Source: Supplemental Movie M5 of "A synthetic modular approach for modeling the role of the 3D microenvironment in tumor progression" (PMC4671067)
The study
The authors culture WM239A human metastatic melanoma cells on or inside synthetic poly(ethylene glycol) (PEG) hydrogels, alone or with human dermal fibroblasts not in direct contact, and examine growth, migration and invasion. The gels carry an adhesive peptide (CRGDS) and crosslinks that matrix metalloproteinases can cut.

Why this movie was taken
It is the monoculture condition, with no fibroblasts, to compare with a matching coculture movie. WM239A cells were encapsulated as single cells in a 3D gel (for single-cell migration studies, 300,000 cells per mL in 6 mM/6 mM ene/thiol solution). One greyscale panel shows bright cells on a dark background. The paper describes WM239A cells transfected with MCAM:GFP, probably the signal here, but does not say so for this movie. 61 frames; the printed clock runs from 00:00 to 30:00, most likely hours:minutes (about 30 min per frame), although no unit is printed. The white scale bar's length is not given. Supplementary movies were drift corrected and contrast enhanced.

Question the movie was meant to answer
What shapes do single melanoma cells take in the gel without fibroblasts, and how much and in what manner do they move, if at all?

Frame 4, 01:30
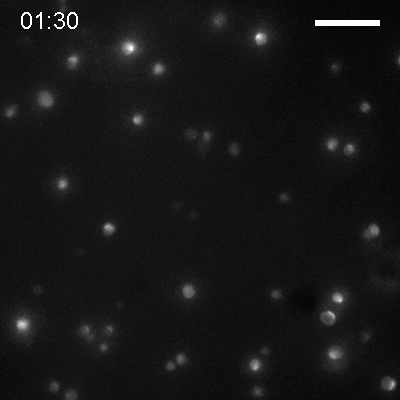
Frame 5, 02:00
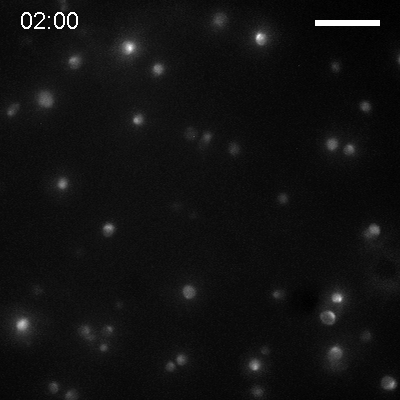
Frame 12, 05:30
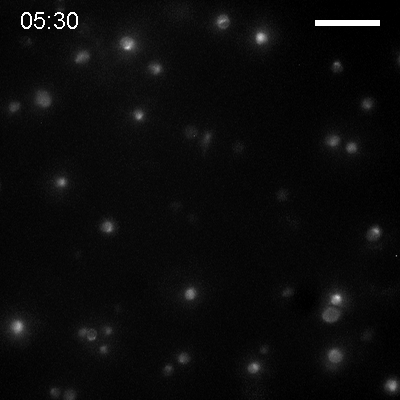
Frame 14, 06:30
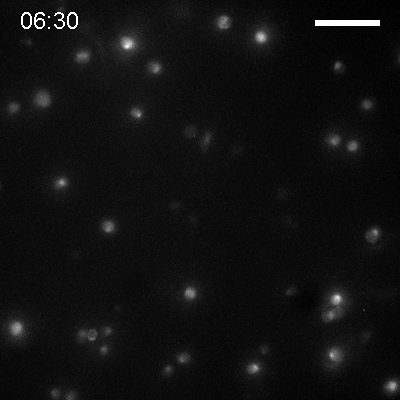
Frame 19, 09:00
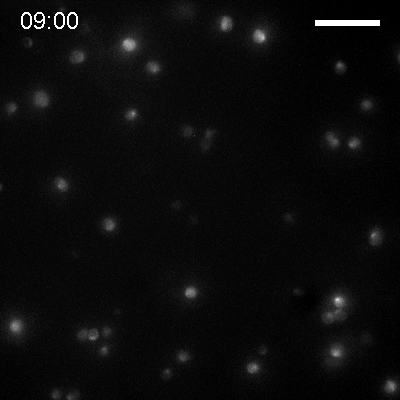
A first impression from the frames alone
A faint cell appears to jump about two diameters within roughly an hour. Seen: a faint round cell holds nearly the same place from 00:00 to 06:30. At 07:30 the signal is faint and smeared about two cell diameters lower. From 08:30 a compact cell sits at the lower position, and the original site is empty. The notes follow only the later cell. Inference: if this is one cell, the step is roughly ten times faster than the dim traveller. That is hard to reconcile with cutting crosslinks in a nanoporous gel, and would suggest slipping along a crack, void or pre-cut channel. One cell leaving focus while another enters is at least as likely, because both are faint and identity rests on timing.

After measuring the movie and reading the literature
The "jumping" melanoma cell is two objects
A faint melanoma cell that seemed to jump about 20 micrometres within an hour is really two bright spots visible together for at least three hours, one slowly fading while its neighbour slowly sharpens.

The suggestion was that a dim melanoma cell shifted about two diameters within an hour, too fast for a cell cutting through a nanoporous gel, perhaps by sliding along a crack. The first reader named the right disproof: both objects visible in one frame. What cannot be tested is depth, because no z-stack, nuclear marker or beads accompany this movie.

Both objects are visible, in all seven frames from 9 to 15 (04:00 to 07:00). A local contrast stretch shows a compact upper cell and a faint, broad lower one side by side. At frame 12 the lower site is about ten blank-site standard deviations above background while the upper is nearly three times brighter. Two spots fit far better than one elongated spot in each of these frames. The same test returned no second object for one synthetic cell in 40 of 40 trials and a strong one for two synthetic cells in 8 of 8. The sites lie about 21 um apart and each wanders only a few pixels. By contrast, a cell that truly travels in this movie is followed as one continuously shifting spot.

The change is gradual and opposite: the upper dims over about four hours and widens late, the lower begins broad and faint, then narrows and brightens until frame 23. The likeliest reading is one cell leaving the focal plane while another enters, at about 80%; this is inference. Two points count against it. The upper loses over half its brightness before it clearly widens, so loss of label or death is possible for that cell. And comparable in-place changes occurred at only 3 of 35 other sites, making two neighbours changing together a coincidence, or a sign of shared axial motion. Neither point restores a jump. Lateral drift and duplicated frames are excluded.

A cell pouring through a hidden neck would also show two lobes, and the brightnesses are anticorrelated. But the midpoint signal is explained by the lower cell's halo and a blurred beginning does not fit; I give it about 2%.

M4 cannot serve as a test, since its cells move. The source paper calls these cells minimally motile and rounded; none of Figures 1-3, S1 or S2 shows this experiment. Closest related work, PMC3857815, tracked real migration in z-stack projections. This is mistaken identity, not fast migration, and gives no evidence for cracks or channels.

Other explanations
1) One cell jumping along a crack or void: predicts one object at a time. Against: 7 of 7 overlap frames and the calibrated two-spot test. Control: a cell that really moves in this movie, (275,294) to about (302,292) over frames 4-22, is followed as one continuously shifting spot, mostly 0-2 px and at most about 4 px per frame. Under 1%. 2) One cell squeezing through an out-of-focus neck, both lobes visible. For: amplitudes anticorrelated (r = -0.82); summed flux roughly flat, about 3400-5800 (ill-constrained). Against: lower starts as a broad blur, no bridge beyond halo, no approach of the parts in well-fitted frames. About 2-3%. 3) Whole-field focus drift as contributor: for, opposite-sign changes elsewhere, such as (222,21) rising 45 to 123 while narrowing; against, bright cells such as (190,292) and (260,37) nearly constant, 16 of 39 sites stable. About 30%, compatible with two cells. 4) Upper cell dies, bursts or loses GFP while the lower rises independently: for, upper dims from 44 to 16 by frame 13 with almost no widening. About 15%, also two cells. 5) Registration shift or splice: rejected.

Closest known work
PMC4671067 (opened): same movie; 'minimally motile' rounded cells, consistent with two nearly stationary objects; silent on this pair. PMC3857815 (opened in keyword passages): HT-1080 and WM239a cells in MMP-degradable PEG gels, rounded WM239a migration at 30 min per frame, no HT-1080 moved more than one cell length with MMP inhibitor, tracks made on z-stack projections. Differs: genuine motion, not a pair mistaken for one. Searches for focal-plane identity errors in gels gave nothing on point from titles and openings. Nothing biological is left as new; only the correction of this reading.

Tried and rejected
One moving spot (calibrated); drift or splice; bridge (a check version used wrong columns and is void, corrected); flux conservation (wide fits hit bounds); M4 census (uninformative on mechanism). An automatic single-spot tracker made the same false 11 px jump on this object. Against my reading: large in-place changes in only 3 of 35 other sites; upper dims before it widens; anticorrelated amplitudes; late single-spot frames still give delta-BIC 67-116.

